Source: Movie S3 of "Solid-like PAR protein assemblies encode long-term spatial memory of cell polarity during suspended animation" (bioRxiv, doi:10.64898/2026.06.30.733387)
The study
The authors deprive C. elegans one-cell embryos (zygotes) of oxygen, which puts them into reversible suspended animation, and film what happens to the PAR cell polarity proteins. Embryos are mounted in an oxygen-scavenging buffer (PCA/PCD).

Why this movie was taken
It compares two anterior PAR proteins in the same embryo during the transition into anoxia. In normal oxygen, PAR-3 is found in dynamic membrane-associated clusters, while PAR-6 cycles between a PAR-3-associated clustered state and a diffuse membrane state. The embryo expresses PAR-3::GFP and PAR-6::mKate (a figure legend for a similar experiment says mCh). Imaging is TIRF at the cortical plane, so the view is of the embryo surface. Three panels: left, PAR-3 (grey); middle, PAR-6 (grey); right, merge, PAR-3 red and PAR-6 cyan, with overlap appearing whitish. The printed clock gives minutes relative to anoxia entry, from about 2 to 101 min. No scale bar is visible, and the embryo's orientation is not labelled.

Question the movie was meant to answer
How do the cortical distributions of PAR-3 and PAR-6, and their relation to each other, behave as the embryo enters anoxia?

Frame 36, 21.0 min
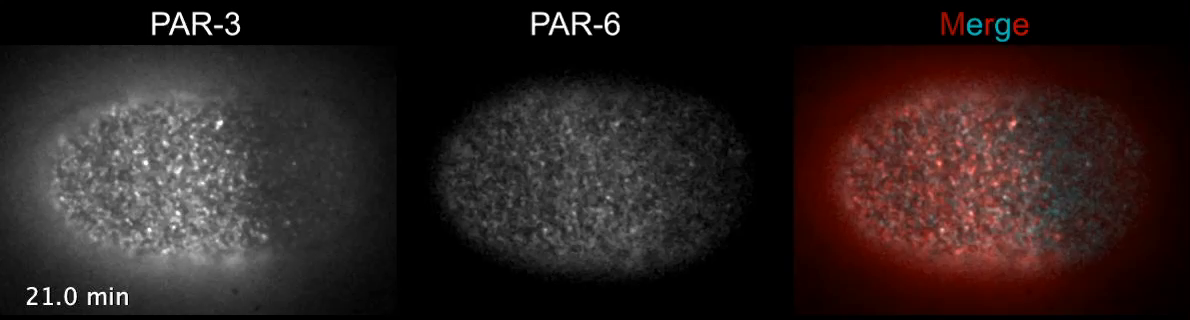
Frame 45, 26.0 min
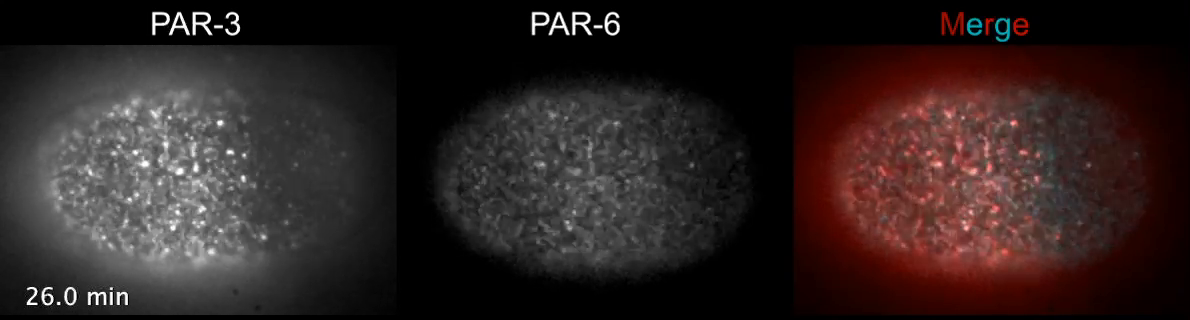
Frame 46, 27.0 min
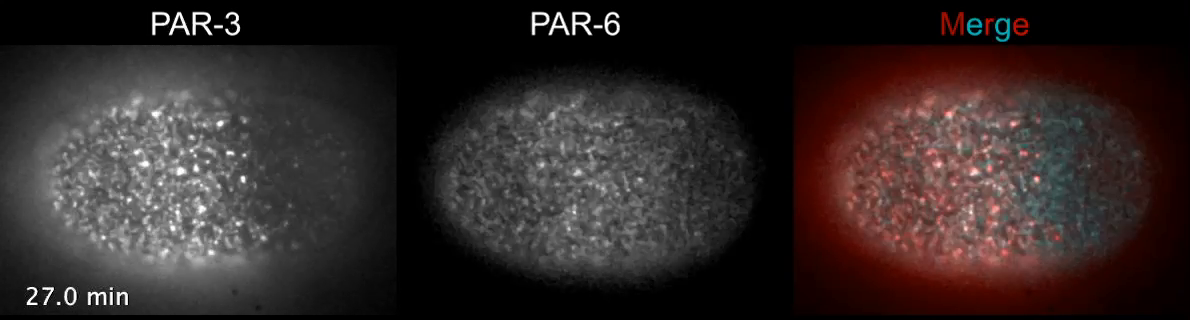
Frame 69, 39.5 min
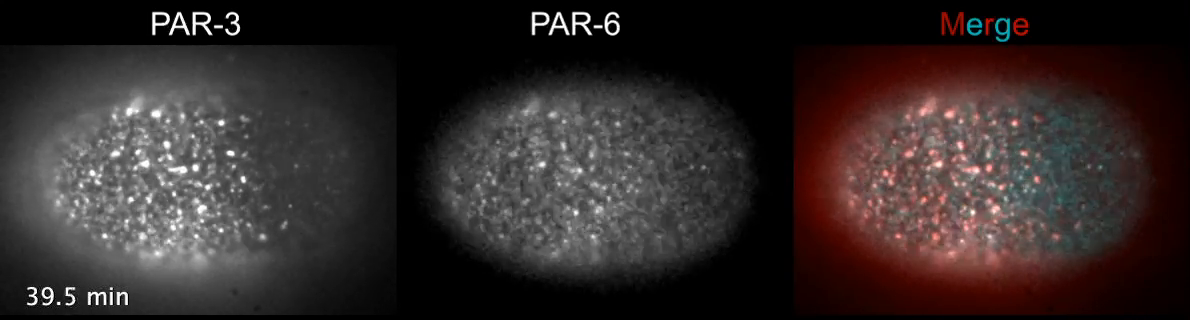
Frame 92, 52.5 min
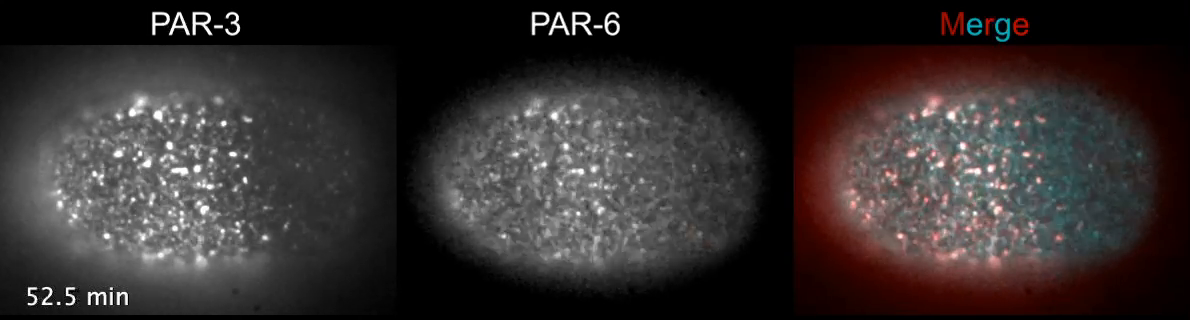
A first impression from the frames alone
PAR-6 shifts toward stable PAR-3 clusters while those clusters coarsen, so the two proteins become more tightly associated in anoxia. Seen: at 2 min PAR-6 is a fine, mostly non-matching texture. From about 21 to 26 min it gathers at PAR-3-rich sites, and by 39.5 to 52.5 min its lasting foci sit on large PAR-3 clusters. Enrichment rises almost together with PAR-3 coarsening rather than after it. Known: PAR-6/PKC-3 normally cycles between PAR-3 clusters and a CDC-42-dependent diffuse pool. Inference: loss of ATP or GTP blocks release from PAR-3, through a stalled kinase-substrate complex, loss of active CDC-42 as competitor, or both. PKC-3 drug inhibition in oxygen is reported to reduce clustering, so simple kinase loss is not enough. Merge paleness cannot be used to score this, because the PAR-6 channel flickers.

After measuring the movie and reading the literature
PAR-6 gathers on growing PAR-3 clusters without oxygen
In the one worm embryo filmed in both colours during oxygen loss, PAR-3 gathers into larger, still clusters and PAR-6 increasingly sits on them; this is real, but it is the result the paper made the movie to show and has already measured.

What cannot be tested here comes first. Only one movie, of one embryo, shows both proteins at the cortex. There is no GFP-only anoxic control and no measure of ATP, CDC-42 or PKC-3, so the cause is untested.

In oxygen, PAR-6 divides its time between clusters of the scaffold PAR-3 and a diffuse membrane state tied to CDC-42. The first reader saw PAR-6 move onto PAR-3 clusters as oxygen ran out. That is correct, and it is the stated purpose of the movie.

What is seen. Correlation of the two proteins rises between 8.5 and 52.5 min in 16 of 16 anterior tiles, and late on 151 of 154 PAR-3 clusters carry locally raised PAR-6, against 36-45% at shifted positions. Overall it goes from 0.35 to 0.79, with shifted masks near zero; PAR-6 contrast at PAR-3 peaks climbs from 0.09 to 0.39 between 8.5 and 39.5 min. The rise holds at equal PAR-6 brightness (0.36 to 0.65), after noise correction (0.54 to 0.86) and, more weakly, without saturated areas (0.41 to 0.64).

What went against the first reading. PAR-6 already matches PAR-3 at three times chance at 2 min, and the rise starts near 10 min. Which protein leads depends on the metric. The diffuse anterior pool does not visibly fall, though the paper says enrichment is at its expense.

Is the red signal PAR-6? GFP can turn red in low oxygen. A leak should track green, yet the red/green ratio varies about fourfold between clusters, reproducibly, and 3 of 196 red spots have essentially no green. PAR-6::GFP alone forms PAR-3-dependent clusters. Leak is unlikely to be the main cause; a part is not excluded, and the S5 check was inconclusive.

Repeats. PAR-3 coarsening repeats in S2 and S4, 3 of 3 embryos.

Mechanism, inferred. A shift toward the PAR-3-bound state is supported by the paper's RNAi data. A block of release is not: PAR-6 still exchanges in minutes and is about 95% mobile at 1 h. PKC-3 inhibition lowers PAR-6 clustering in oxygen, so kinase loss alone points the wrong way. The authors also call their account speculative.

Source and novelty. The shift is reported in the text, in Fig 2A-C and 2F-J, in the Fig 6 model and in the movie's title. The nearest other paper opened, PMC5563072, gives the two-state cycle in oxygen. Only the time course inside S3 is left as new, and it is minor.

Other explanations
1. Dim PAR-6 lowers early r. For: noise correction lifts r at 9 min from 0.42 to 0.54. Against: the rise survives at equal brightness. Contributes; 5% as sole cause.

2. GFP leaking into red, including low-oxygen green-to-red conversion. The decisive test, PAR-3::GFP alone under anoxia in the red channel, cannot be run here. For: EGFP gives a 535/600 nm form in low oxygen with reductants under strong blue light (PMC7405548); slope and red background both rise; 151 of 154 clusters are positive, as leak would give. Against: red/green ratio per cluster spans 0.25-0.96 (5th-95th percentile) and is reproducible (Spearman 0.62, 98 unsaturated spots); of 196 red spots, 3 have essentially no green; PAR-6::GFP alone forms PAR-3-dependent clusters. S5 is inconclusive: the GFP::PAR-2 edge shows red minus cytoplasm of -10 to +6 across anoxia frames, positive in some. 5% as sole cause; a partial contribution is open.

3. PAR-6 follows PAR-3 at fixed ratio. For: slope is flat from 8.5 to 21 min and after about 52 min. Against: slope rises about 1.6 fold between 21 and 52 min even without saturated areas (0.32 to 0.50). About 10% for that interval.

4. Cell cycle. PAR-3 contrast dips then rises in S2, S3 and both S4 embryos. Fig 2C says pre- and post-NEBD embryos converge. Complementary, not rival.

5. Flicker or focus. Red anterior and posterior levels flicker together (r 0.99); local-background measures rise smoothly. Rejected.

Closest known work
- Nearest: the source preprint 10.64898/2026.06.30.733387 (opened): same embryo type, proteins, conclusion and near-identical ATP/GTP model. What is left as new: only the time course within Movie S3.
- PMC5563072, Rodriguez 2017 (opened, passages): nearest other paper. PAR-6/PKC-3 cycles between PAR-3 clusters and a CDC-42 diffuse state in oxygen; CRT90 reduces PAR-6 clustering, as does CDC-42(Q61L). Same two-state model, no anoxia.
- PMC11774777, Vargas 2024 (opened, passages): Par-3/Cdc42 exchange on the Par complex by allostery, in vitro.
- PMC7405548 (opened, passages): low-oxygen green-to-red conversion of EGFP; an imaging caution.
- PMC9793311, PMC11996676, PMC11383301 (abstracts only): Cdc42/Par-3 negative cooperativity; stalled aPKC-Par6-Lgl complex; PAR-3 oligomer feedback.

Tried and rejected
- Frame-to-frame reliability correction of r: above 1 early because clusters change within one 30 s interval; replaced by a noise-against-brightness model.
- Constant-noise model: early r 0.71-0.88; rejected because early posterior variance (11) is below the assumed noise (about 50), with the caution that dark pixels are clipped.
- First per-spot ratio test gave -0.11 because spots were not re-located between time windows; re-located and averaged it gave 0.62. PAR-6 residuals after removing PAR-3 were only weakly reproducible (0.15-0.36).
- Halo outside the embryo, green 61 and red 4, as a leak bound: suggestive only, red black level unknown.
- Merge colour not used, because it flickers.
- S5 GFP::PAR-2 edge as a leak check: inconclusive.
- Searches on anoxia/energy stress and PAR polarity found no earlier report.

